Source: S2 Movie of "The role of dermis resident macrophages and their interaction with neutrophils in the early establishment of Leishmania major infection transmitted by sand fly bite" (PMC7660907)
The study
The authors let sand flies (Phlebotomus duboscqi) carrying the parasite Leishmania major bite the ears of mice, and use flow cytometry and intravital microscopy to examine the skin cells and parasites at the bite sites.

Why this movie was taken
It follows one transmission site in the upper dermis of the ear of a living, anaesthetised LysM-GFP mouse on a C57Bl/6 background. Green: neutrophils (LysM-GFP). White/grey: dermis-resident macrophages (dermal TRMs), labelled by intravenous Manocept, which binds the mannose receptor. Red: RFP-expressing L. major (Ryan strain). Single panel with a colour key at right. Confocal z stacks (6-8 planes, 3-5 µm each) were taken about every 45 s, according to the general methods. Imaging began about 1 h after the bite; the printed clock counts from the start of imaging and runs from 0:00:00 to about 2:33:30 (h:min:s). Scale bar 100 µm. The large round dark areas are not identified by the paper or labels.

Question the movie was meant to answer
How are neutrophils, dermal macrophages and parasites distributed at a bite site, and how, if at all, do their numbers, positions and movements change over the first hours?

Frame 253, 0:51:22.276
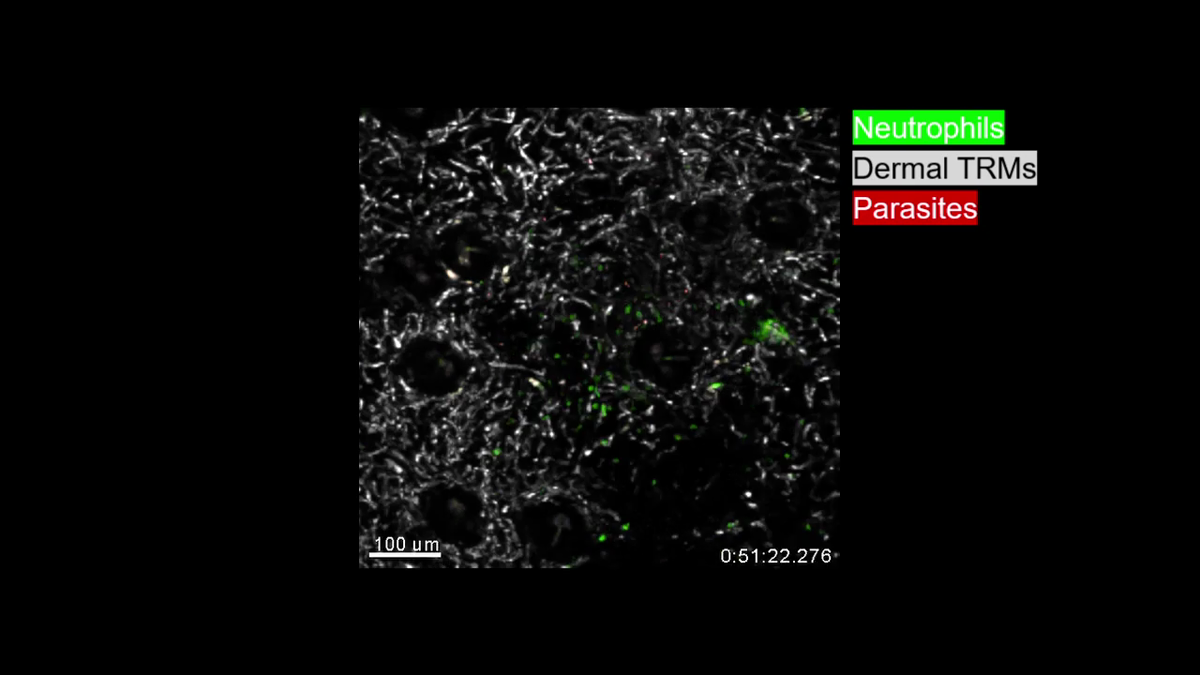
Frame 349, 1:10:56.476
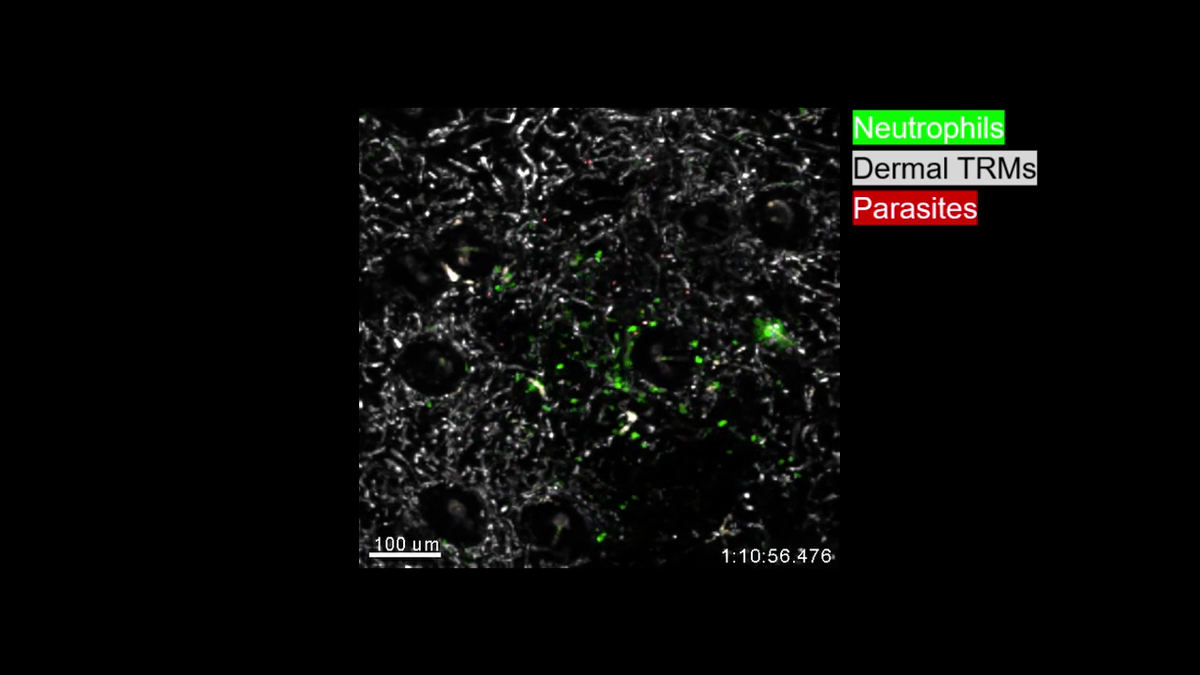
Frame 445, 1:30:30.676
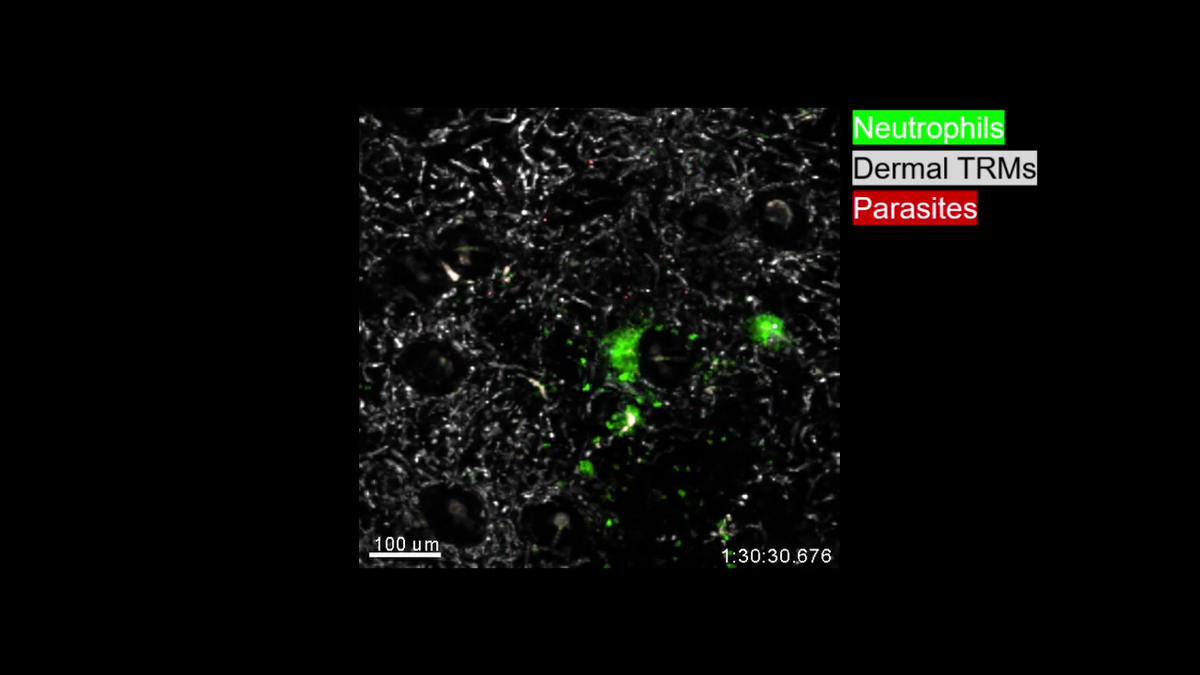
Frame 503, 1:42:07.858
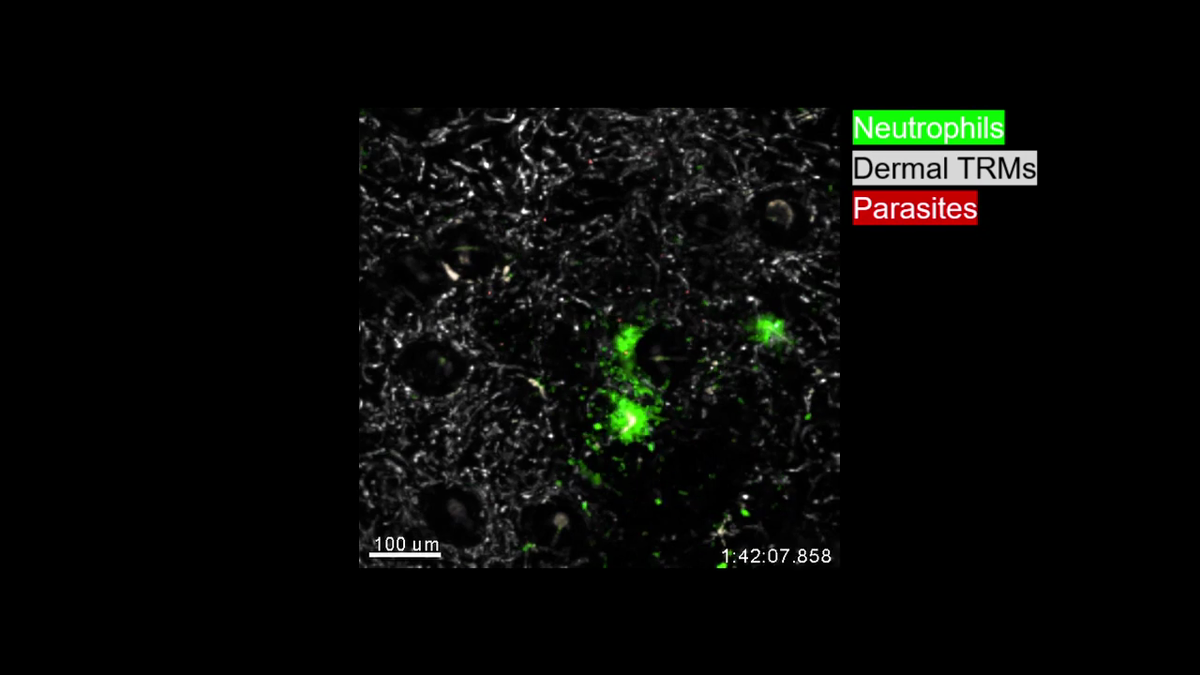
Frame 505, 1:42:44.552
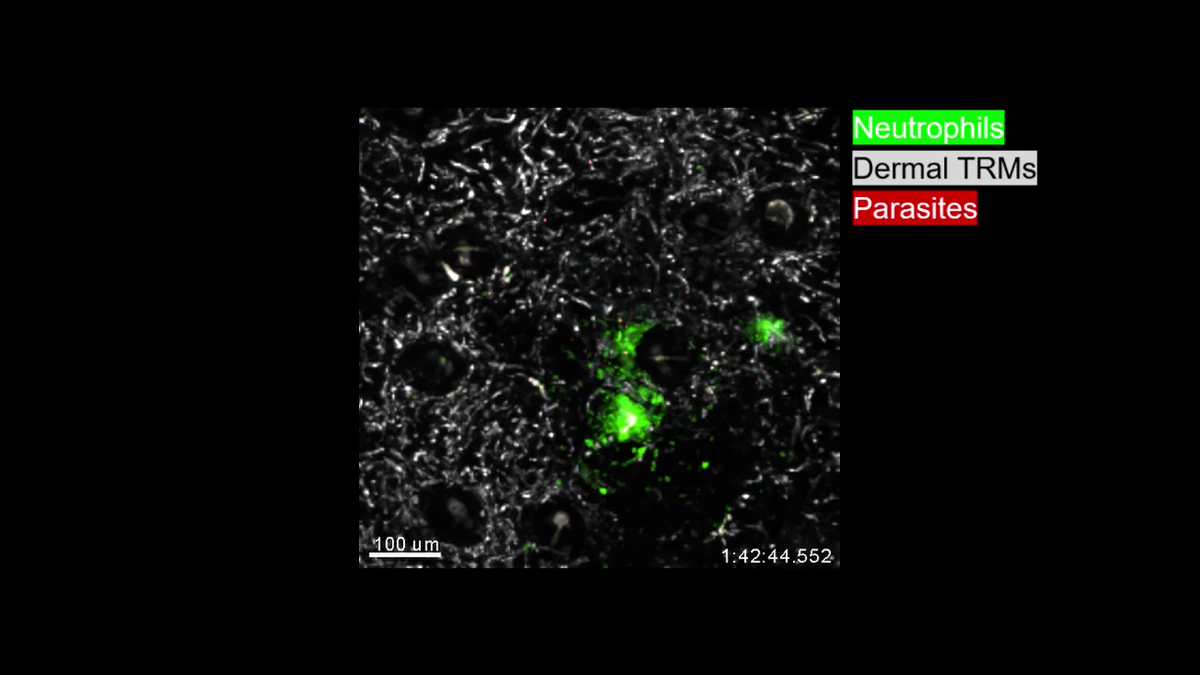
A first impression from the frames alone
A parasite fixed for over an hour starts moving at crawling pace once a neutrophil covers it, and ends inside the swarm. Frames: the brightest RFP speck stays put until about 1:15, then overlaps LysM-GFP signal and travels about 45 µm into the forming swarm by about 1:23, while a neighbour about 15 µm away stays still. Inference: a neutrophil picks up and carries an apparently immobile extracellular or weakly held parasite and delivers it to a swarm, which could concentrate parasites and pass them between cells. The notes also record an earlier short joint displacement of a fainter speck at about 0:15, which suggests this is not unique.

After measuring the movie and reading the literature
Stuck parasite starts moving alongside neutrophil signal
One Leishmania parasite that had sat still for about 75 minutes beside a hair follicle, despite repeated neutrophil contact, then travelled about 45 micrometres alongside neutrophil signal into a growing neutrophil cluster and stopped there; this sequence was seen once, and another parasite reached the same cluster with little visible neutrophil signal.

What could not be tested comes first. The movie is a projection sampled every 37 s, so whether the parasite is inside a neutrophil, towed or pushed is unknown, and I ran no null for chance overlap in a field full of green cells. One general prediction, that parasites move only with neutrophil signal, came out against the claim.

The event itself is real, for one speck. The brightest red speck on the central follicle wall stays within 2-3 um for about 75 minutes. Near 1:15:30 it leaves and can be followed for about 46 um until about 1:23, at first 10-15 um/min. Its old site is then empty, tissue drift is at most 0.1 px, and a second parasite 16 um away does not move. The move starts after the highest green overlap of the preceding series, and the speck advances at the front edge of an elongated green body. Movement by a LysM-GFP cell, probably a neutrophil, is the best reading, at about 0.65.

Several measurements speak against the simple story. Green signal was adjacent in 30 of 41 samples, and over the speck in 12, without moving it; overlap was already strong at frames 341-353. At the first step the overlap drops rather than rises, and the speck lies beside the green cell, which weakens engulfment. A second speck approaches the same cluster with little green signal until it reaches the edge. In S1, 6 of 35 long tracks moved more than 8 um and 4 of the 6 were green-poor. None showed a clean pick-up.

After arrival the speck shifts only about 9 um in roughly 37 minutes, while local green signal thins from about 177 to 15 grey levels. It is left where the cluster had been. That it was delivered for, or used in, passing between cells is not shown.

The source paper plots neutrophil motion and colocalisation for this movie, not parasite displacement. It calls S1 parasites immobilised. Fig 3 draws parasite tracks of tens of micrometres in neutrophil-rich zones at other sites, so parasite movement near neutrophils is already displayed. Neutrophil uptake of L. major is established (PMC8302578). Two likely precedents, on Leishmania and Toxoplasma, could not be opened.

What is left is a well-resolved single example of a known kind, with two details worth checking in raw stacks: the delay despite contact, and the arrest after arrival.

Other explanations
(1) Carriage by a GFP-negative or dim cell with neutrophils alongside, ~0.22. For: D moves with little GFP; A has strong grey signal before moving (blue ~100-160); GFP overlap falls at the first step. Against: A advances with the edge of a GFP body and no grey cell body is seen travelling. (2) Two specks exchanging in depth, ~0.06. Against: old spot vanishes exactly as the moving one appears, with continuous steps. (3) Self-propelled parasite, ~0.05. Against: 75 min at rest. (4) Drift or refocus, <0.02: 0.1 px or less, neighbour still. (5) Separate and not exclusive, ~0.1: the speck is debris or autofluorescent rather than a live parasite; bright in all three display channels but with the red rim of the other parasites.

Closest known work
Nearest opened: PMC7660907 (the source; opened, passages and Figs 2-3): parasite-neutrophil colocalisation, swarming, and parasite tracks near neutrophils. What is left as new is only the single timed sequence: rest despite contact, sudden move, arrest in a cluster. PMC8302578 (opened, passages): 2-photon L. major needle infection, neutrophils accumulate within 2 h and phagocytose parasites; no carriage into a swarm in what I read. PMC2583051 (opened, passages): dermal DCs take up L. major and become immobile; different cell. PMC3280984 (abstract only): DCs capture infected neutrophils. PMC2606057 and PMC2569002, which I recalled as Peters 2008 (Leishmania) and Chtanova 2008 (Toxoplasma swarms), could not be opened, so prior report there is not excluded. Coombes 2013, motile invaded neutrophils in Toxoplasma infection: title only, in a reference list.

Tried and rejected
First crop was the wrong area. Fixed-window tracking lost A when it moved; re-tracked stepwise. Drift, refocus, duplicate frames and speck exchange checked and do not explain the move. 'Movement always needs GFP' rejected (D; 4 of 6 S1 movers). 'Contact triggers movement' rejected (30 of 41 samples adjacent without movement). Automatic tracks can swap identity in crowded places; two of four long S2 segments above 20 um were not verified. No statistical null was run for chance GFP overlap at the onset, and S3 parasites were not tracked by me.

